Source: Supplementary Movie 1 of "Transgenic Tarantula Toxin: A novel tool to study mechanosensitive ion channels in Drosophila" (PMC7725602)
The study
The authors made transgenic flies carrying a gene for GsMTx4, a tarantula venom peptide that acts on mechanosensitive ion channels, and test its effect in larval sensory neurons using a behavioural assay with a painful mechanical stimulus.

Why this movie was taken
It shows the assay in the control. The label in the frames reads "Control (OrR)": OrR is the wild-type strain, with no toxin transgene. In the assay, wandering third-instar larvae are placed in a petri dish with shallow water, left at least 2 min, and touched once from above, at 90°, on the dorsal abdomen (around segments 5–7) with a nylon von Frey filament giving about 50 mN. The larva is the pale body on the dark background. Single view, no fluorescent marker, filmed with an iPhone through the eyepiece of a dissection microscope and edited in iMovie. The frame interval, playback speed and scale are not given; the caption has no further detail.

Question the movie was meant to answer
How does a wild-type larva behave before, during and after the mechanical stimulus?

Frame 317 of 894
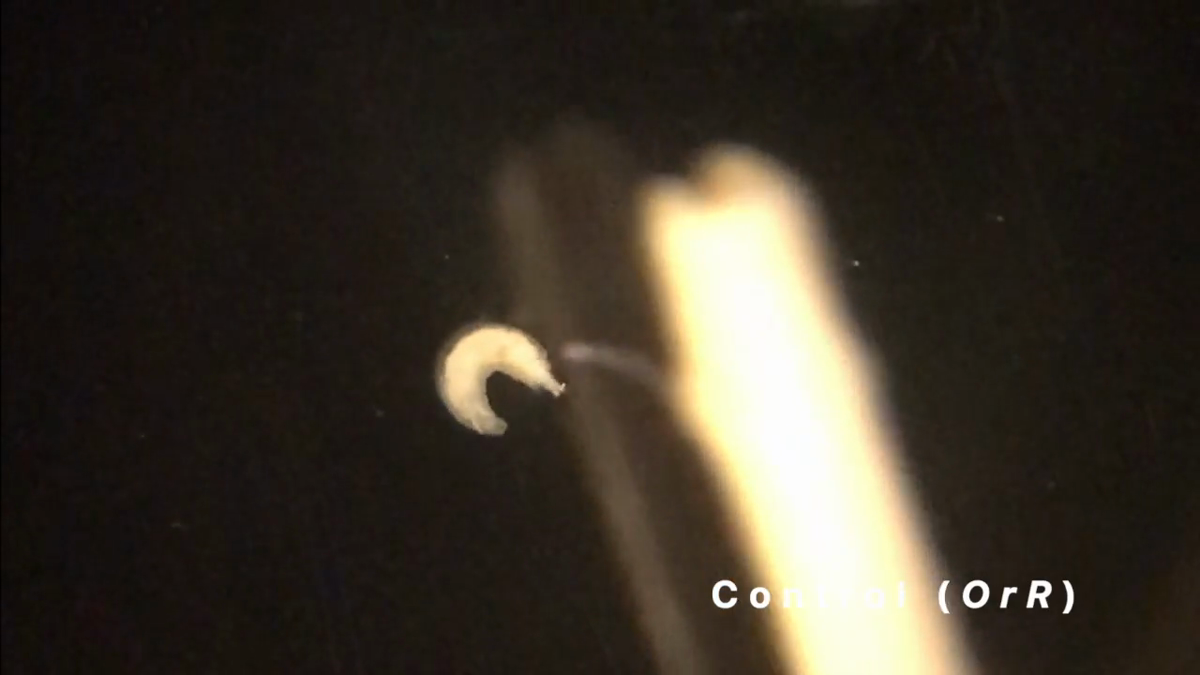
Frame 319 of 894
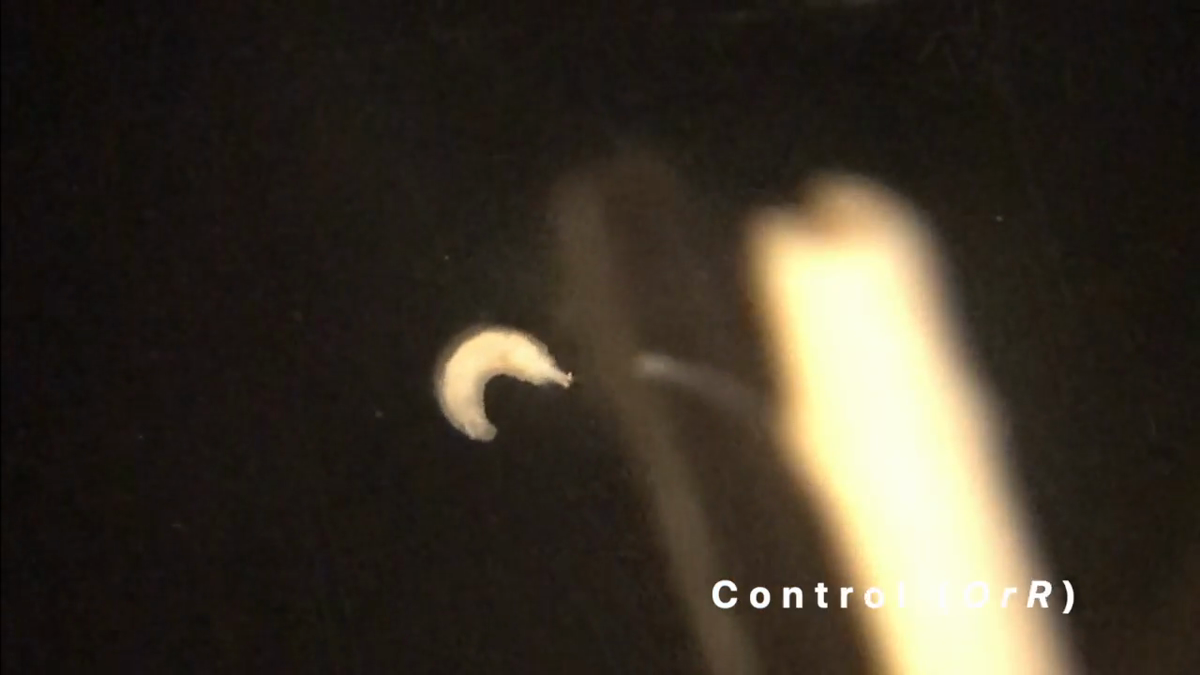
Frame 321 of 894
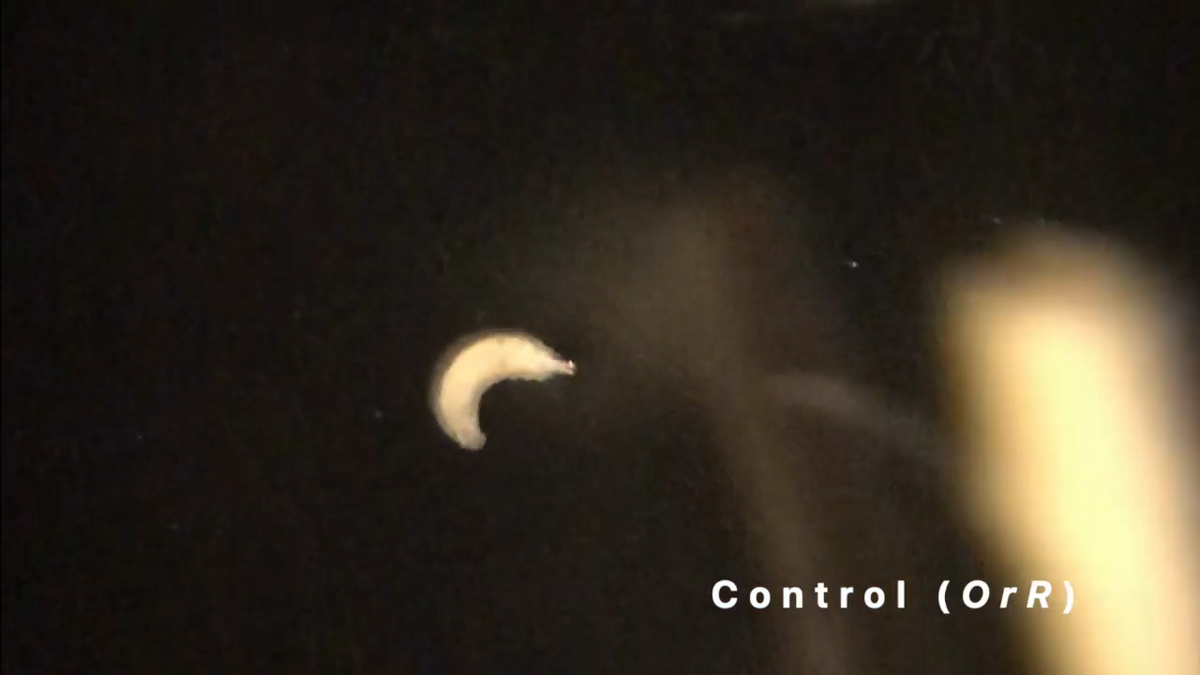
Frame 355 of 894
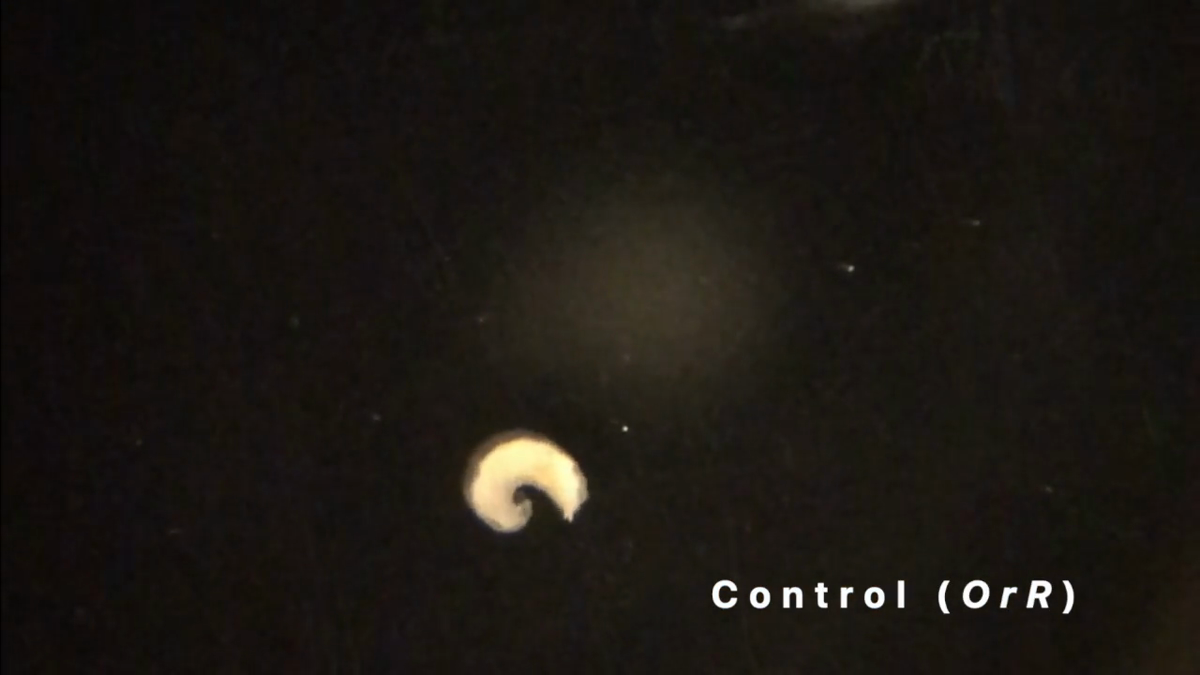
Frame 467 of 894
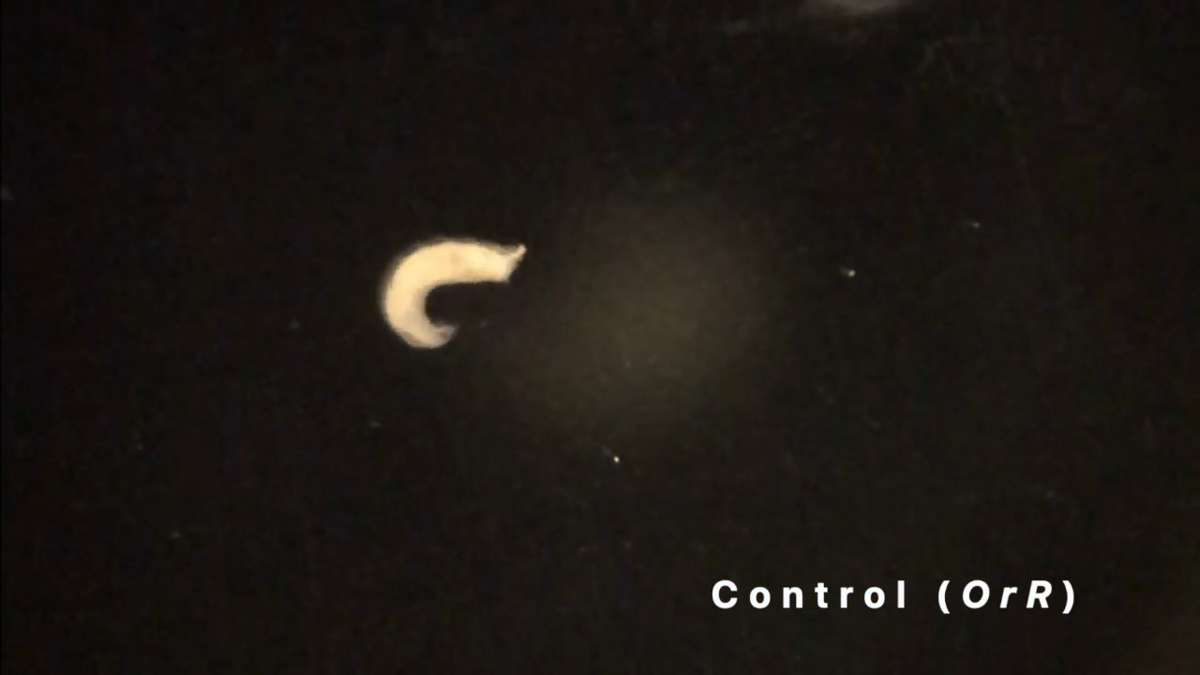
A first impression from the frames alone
Rolling reverses direction with no further touch, while the C keeps facing the same way. Seen in frames and recorded in notes 15-16: the surface first turns toward the concave side and the body travels that way (about 321-345). The larva coils tightly (355-357). It then turns two and a half to three times toward the convex side and travels the opposite way (about 361-467), without the C swapping sides. Bend side and roll direction are therefore separate choices in this animal. Inference: the circling muscle contraction can be sent either way round the body, and the tight coil may be a reset between the two. A first turn driven partly by elastic recoil or splash flow remains possible.

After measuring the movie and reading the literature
Poked larva turns one way, rolls back
In one wild-type fly larva filmed after a painful poke, the body turned about a third of the way round toward the inside of its C-shaped bend, paused in a tight coil, then rolled almost three times the other way without moving the bend to its other side and without a new touch.

What could not be tested comes first: muscle activity was not imaged, there is one reversal in one larva, and the paper's only other movie shows a toxin larva with no roll bout. Cause and generality are therefore open.

A Drosophila larva poked painfully bends into a C and rolls sideways about its long axis. The first reader claimed that this wild-type larva rolled first toward the inside of the C, coiled, and then rolled the other way with the C facing the same side.

The change of sign is real. With the larva straightened along its midline, a dark spot crosses from the convex edge to the midline at frames 321-327, and later repeatedly crosses toward the convex edge. Without picking a spot, the skin pattern at about 315-331 runs backwards through the views that three of three later turns run forwards. Six of six windows starting at 315-325 match better backwards, the last two only marginally; 45 of 45 later windows match forwards. About 2.9 later turns occur over 357-469. The C loosens to about 80 degrees and closes to 286 but keeps its side until after 489.

The first turn is smaller than claimed. Only 0.35-0.4 of a turn is tracked. From 327 the matching becomes weakly forward, so about half of the travel toward the concave side has no tracked rotation and may be sliding or bending. It could be called a writhe or partial rotation.

Was it active? The filament has left the skin by 315-317, yet the larva speeds up afterwards, from 2-4 to 9-16 pixels per sample. Recoil should do the opposite. Specks barely move, though they may be stuck to the dish. Against this, backward turning begins at the moment of release and withdrawal overlaps it. I put an active first turn at about 60%. The later roll is untouched and sustained.

The idea that bend side and roll direction are separate fits this animal but is not new. The nearest paper opened, a 2026 muscle-imaging study, reports that direction follows recruitment order irrespective of initial bend orientation, with reversed sequences for the two directions. What remains is one example of the sign changing within a bout. The 'reset coil' is speculation.

The source text and Fig. 2 neither report nor plot this; Fig. 2D draws one-way rolling away from the stimulus. Cooney 2023 and Liang 2025, the likeliest prior reports, could not be read.

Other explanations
(1) Partial rotation, writhe or unwinding of a twist imposed under the filament, not a roll. For: only 0.35-0.4 turn tracked, no clear backward rotation after about 331; filament pinned the tail until about 307-313; Robertson et al. score partial rotations as writhing. Against: body travels about 61 px toward the concave side while it turns (319-331), as rolling on a floor would. About 35% as the better label; it can be active or passive.
(2) Elastic recoil or filament drag as main cause of the first turn. For: timing at release. Against: acceleration after loss of contact. About 20%.
(3) Flow from withdrawal swept and turned the larva. For: shallow water. Against: specks at (378,417), (446,258), (850,268) move at most about 7-10 px; a loose speck near the tail moves up at 333-335 while the larva moves down. Specks may be stuck to the dish. About 8%.
(4) Swap of head-tail or convex-concave in straightening: the prong-bearing tail stays on the right and the spot motion is visible unwarped. About 1%.
(5) Splice or reversed clip: motion continuous, no duplicates, loose speck moves smoothly. About 1%.
Shares overlap and do not sum to 100%.

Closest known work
NEAREST: PMC13615696 (J Exp Biol 2026), opened, checks. Same - larvae roll clockwise or counterclockwise, the two use reversed muscle sequences, and direction follows recruitment order irrespective of initial C-bend orientation. Differs - optogenetic; 19 recordings each given one direction; no within-bout reversal in the passages read. WHAT IS LEFT AS NEW: only one example of the sign changing within a bout with the C on the same side.
PMC5869015 (Burgos 2018), opened, a check: C-bending and rolling are separable; no reversal in passages read.
PMC3748116 (Ohyama 2013), opened by keyword, a check: random roll direction for stimulus on the back, toward the heated side for lateral heat.
PMC3808285 (Robertson 2013), opened by keyword, a check: partial rotations and back-and-forth movements scored as writhing, which could cover the first turn here.
PMC11357356 (2024), opened by keyword, a check: nothing on roll reversal in passages returned.
NOT READ: Cooney 2023 and Liang 2025 (cited), Hwang 2007; guessed ids failed. They are the likeliest places for a prior report.

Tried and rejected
Raw frame-to-frame texture shift: negative in 5 of 7 steps at 319-331; later 20 positive v 6 negative, but only +14 px over about 2.6 turns, so it undercounts; replaced by phase matching. For the stationary-looking coil (345-357) it sums to +2. Automatic spot detection jumps to body edges (329-337, 367-373), so only consistent runs were used. 8-sample windows are backward only for starts 315-321 (-0.101 to -0.020) and forward from 323. I withdrew my earlier 'half a turn or more' for the first phase: it rested on travel alone, and matching after 327 is weakly against it. Spot track at 471-519 not interpreted because the bend changes side. Real-time rates not given: frame interval unknown.

